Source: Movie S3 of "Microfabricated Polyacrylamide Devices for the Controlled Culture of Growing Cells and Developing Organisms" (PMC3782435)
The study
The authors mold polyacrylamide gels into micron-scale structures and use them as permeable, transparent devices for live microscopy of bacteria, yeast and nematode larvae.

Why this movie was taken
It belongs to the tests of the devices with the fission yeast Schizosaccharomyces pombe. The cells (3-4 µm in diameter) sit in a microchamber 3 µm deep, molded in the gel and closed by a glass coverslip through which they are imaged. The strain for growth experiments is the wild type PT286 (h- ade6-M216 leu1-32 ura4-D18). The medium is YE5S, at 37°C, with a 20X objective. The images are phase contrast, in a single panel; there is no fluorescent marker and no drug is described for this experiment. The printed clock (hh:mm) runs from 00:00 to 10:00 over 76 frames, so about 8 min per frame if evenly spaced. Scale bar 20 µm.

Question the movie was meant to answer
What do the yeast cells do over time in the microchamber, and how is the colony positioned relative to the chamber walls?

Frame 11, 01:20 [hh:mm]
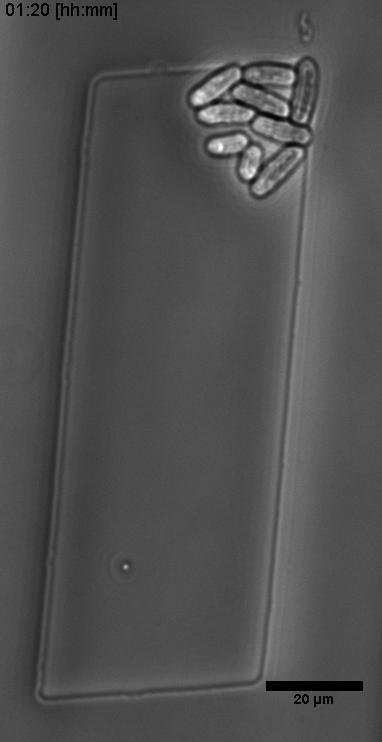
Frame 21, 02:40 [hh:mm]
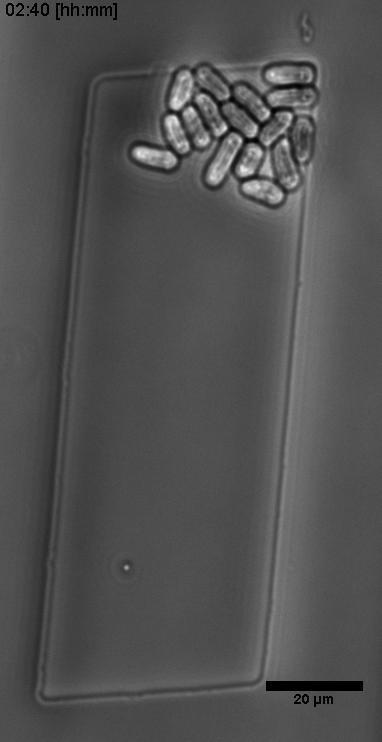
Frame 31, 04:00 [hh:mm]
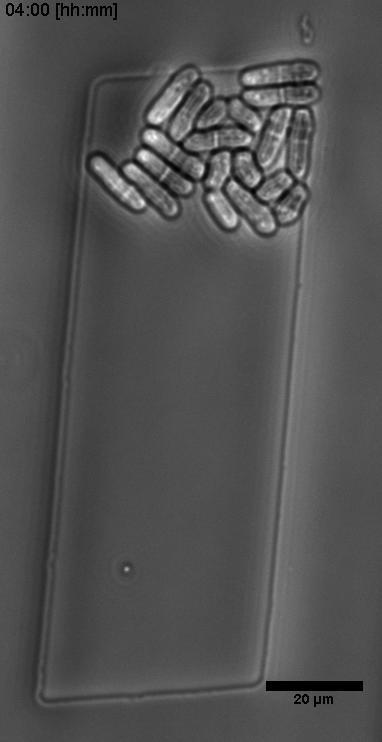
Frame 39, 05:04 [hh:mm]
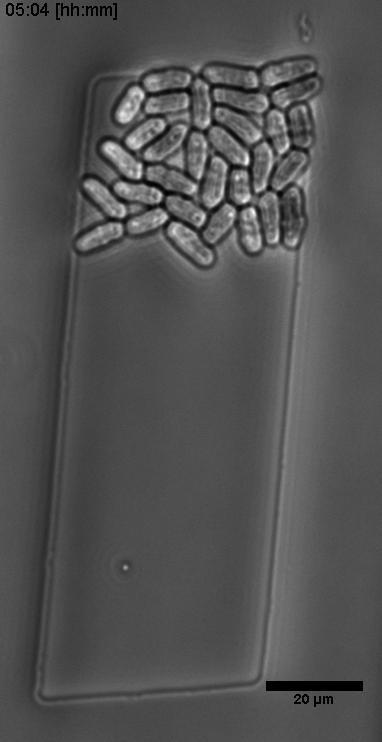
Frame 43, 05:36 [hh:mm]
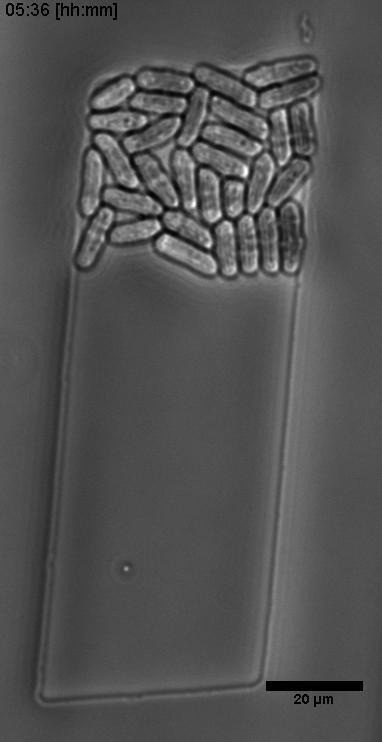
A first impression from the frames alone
Cell-cycle failure is confined to one lineage and appears in three forms: near-immediate growth arrest, a later broad arrest, and late, overlong division. The smaller daughter stays about 8-9 µm and never divides in 8 h 40 min. Its niece stops near 12 µm, looks broader than most neighbours, and is unseptated six hours after birth. The niece's own sister divides late, at about 16 µm. Neighbours with the same contacts cycle in about two hours. Failure in aunt and niece, with a delayed but viable branch, suggests a defect inherited from the founder rather than a crowding effect. Chromosome missegregation, altered ploidy, damage at 37°C or unequal inheritance are guesses; phase contrast cannot distinguish them. Since this founder was also furthest along at the start, its mitosis may have overlapped with loading or the temperature shift.

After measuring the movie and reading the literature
Two related yeast cells stop; neighbours keep growing
In one growing fission-yeast colony, a cell and later its niece stop growing for hours while touching neighbours keep going, which suggests, from a single family, a fault passed down from a shared ancestor, a pattern already reported for naturally failing fission-yeast lineages.

Two cells in this chamber stop growing, and they are aunt and niece. Untestable here: there is one affected family, no nuclear or viability marker and no repeat chamber, so cause and death remain open.

The first founder to divide (F) septates almost medially at frames 9-10 and splits by frame 11 into L and the slightly shorter A. A reaches 8.4 µm within two frames, then changes by 0.01 µm per hour over 8.4 hours and never septates. L septates at 16.0 µm and splits after 160 min. Of its daughters, B elongates at 1.7 µm per hour for about 80 min, halts near 12.3 µm and stays undivided for the rest of the movie. C reaches 16.7-17.3 µm before dividing, also after 160 min. Thirteen other septated cells measured 13.5-15.4 µm, so L and C are overlong; against the two traced comparison cycles of 120 and about 150 min they are barely late. The first reader overstated A's smallness and C's lateness, and missed that L is already overlong.

Is failure confined to this family? Between frames 55 and 59, 2 of 27 cleanly fitted cells did not grow, and they are A and B; the other 25 grew 1.3-5.1 µm per hour, including cells beside them. The remaining 33 of 60 detected cells could not be measured; by eye, no other persistent non-divider was seen.

That argues against crowding, as does A stopping at the open edge. Kinship is the better clue, though modest: about 6% by chance for B's position in the family tree. A and B also stay adjacent, so place and ancestry are partly confounded. Mitosis during loading is not supported, because F grew for an hour in view before septating. Stable diploidy is unlikely, because C's probable daughter divides at ordinary size.

Movie S2 helps. There, two sisters born at frame 30 become granular and take about 6.6 and 9.8 hours to septate, while the other six cells of that time had divided by about frame 50; the slow sisters are apart by then. Both recover. So kin-linked slowing repeats in 1 of 1 comparable movies, but permanent arrest in 0 of 1.

The source paper shows four unmarked stills and says the yeast grow normally. In kind the biology is known: most last siblings of dying wild-type fission yeast never divide, while a fifth are healthy, and descendants of one ancestor fail together among normal neighbours. This movie adds one staggered aunt-niece example. I judge an inherited defect about 70% likely; its nature is untested.

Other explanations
1. Crowding or pressure (5%). Against: A stopped at the open edge of a small colony; L and C, at the free edge, grew longest; 25 of 25 other clean tracks grew in the same packing. 
2. Local leak from A or local gel toxicity such as residual monomer (8%). For: B touches A throughout. Against: other contacting cells grow, and L, also beside A, divided. 
3. Two independent failures (15%). For: published death is about 1-2% per generation in rich medium, so two in about 100 births is ordinary by number; only kinship argues against it. 
4. Tracking error (2%). Consecutive frames and overlays and an independent automatic link over frames 55-59 agree. 
5. Mitosis overlapping loading or the temperature shift (first reader): not supported in its simple form. F grew 10.5 to 13.6 µm over 64 min in the movie before septating. Earlier damage remains possible; loading time is not given. 
6. Specific causes: anucleate A with diploid L is hinted at by overlong L and wide B, but C's width (4.7-5.0 µm) and its likely daughter's division at about 13.7 µm speak against stable diploidy. Aneuploidy, rDNA damage and mitochondrial partition cannot be separated.

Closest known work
PMC5332158 (opened; Spivey 2017), nearest: wild-type S. pombe; 72% of dying cells are below normal division length; last siblings of dying cells: 66% never divided and typically did not grow, 14% divided once and died, 20% healthy. Same: short non-growing cell, failing kin, viable branch. Differs: sister pairs with death scored; here aunt and niece, death not scored. 
PMC5478097 (opened; Nakaoka and Wakamoto 2017): progeny of one ancestor die synchronously, some after a few divisions, while surrounding cells grow. Differs: here the stops are about 4-5 h apart and cells barely swell and do not lyse. 
PMC10112971 (opened): smaller daughters with fewer mitochondria grow slower in dnm1Δ; differs because A is only mildly small and does not grow at all. 
PMC9268660 (abstract opening only): acrylamide slows fission yeast; a device rival. 
PMC5597794 (abstract only): commentary on the same death work. 
Left as new: the staggered aunt-niece timing in one clade.

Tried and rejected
Threshold segmentation split cells badly; replaced by capsule fitting. All-frame background detection died and a check returned nothing, so the colony was never fully tracked. The growth audit gave clean fits for only 27 of 60 cells. Cell-count bookkeeping between frames 55 and 70 was abandoned (false edge fits, clipped top row). Stable diploidy and mitosis during loading were tested and not supported. B's width as a unique mark was dropped: other cells are as wide. The claim that C is clearly late was narrowed to overlong.

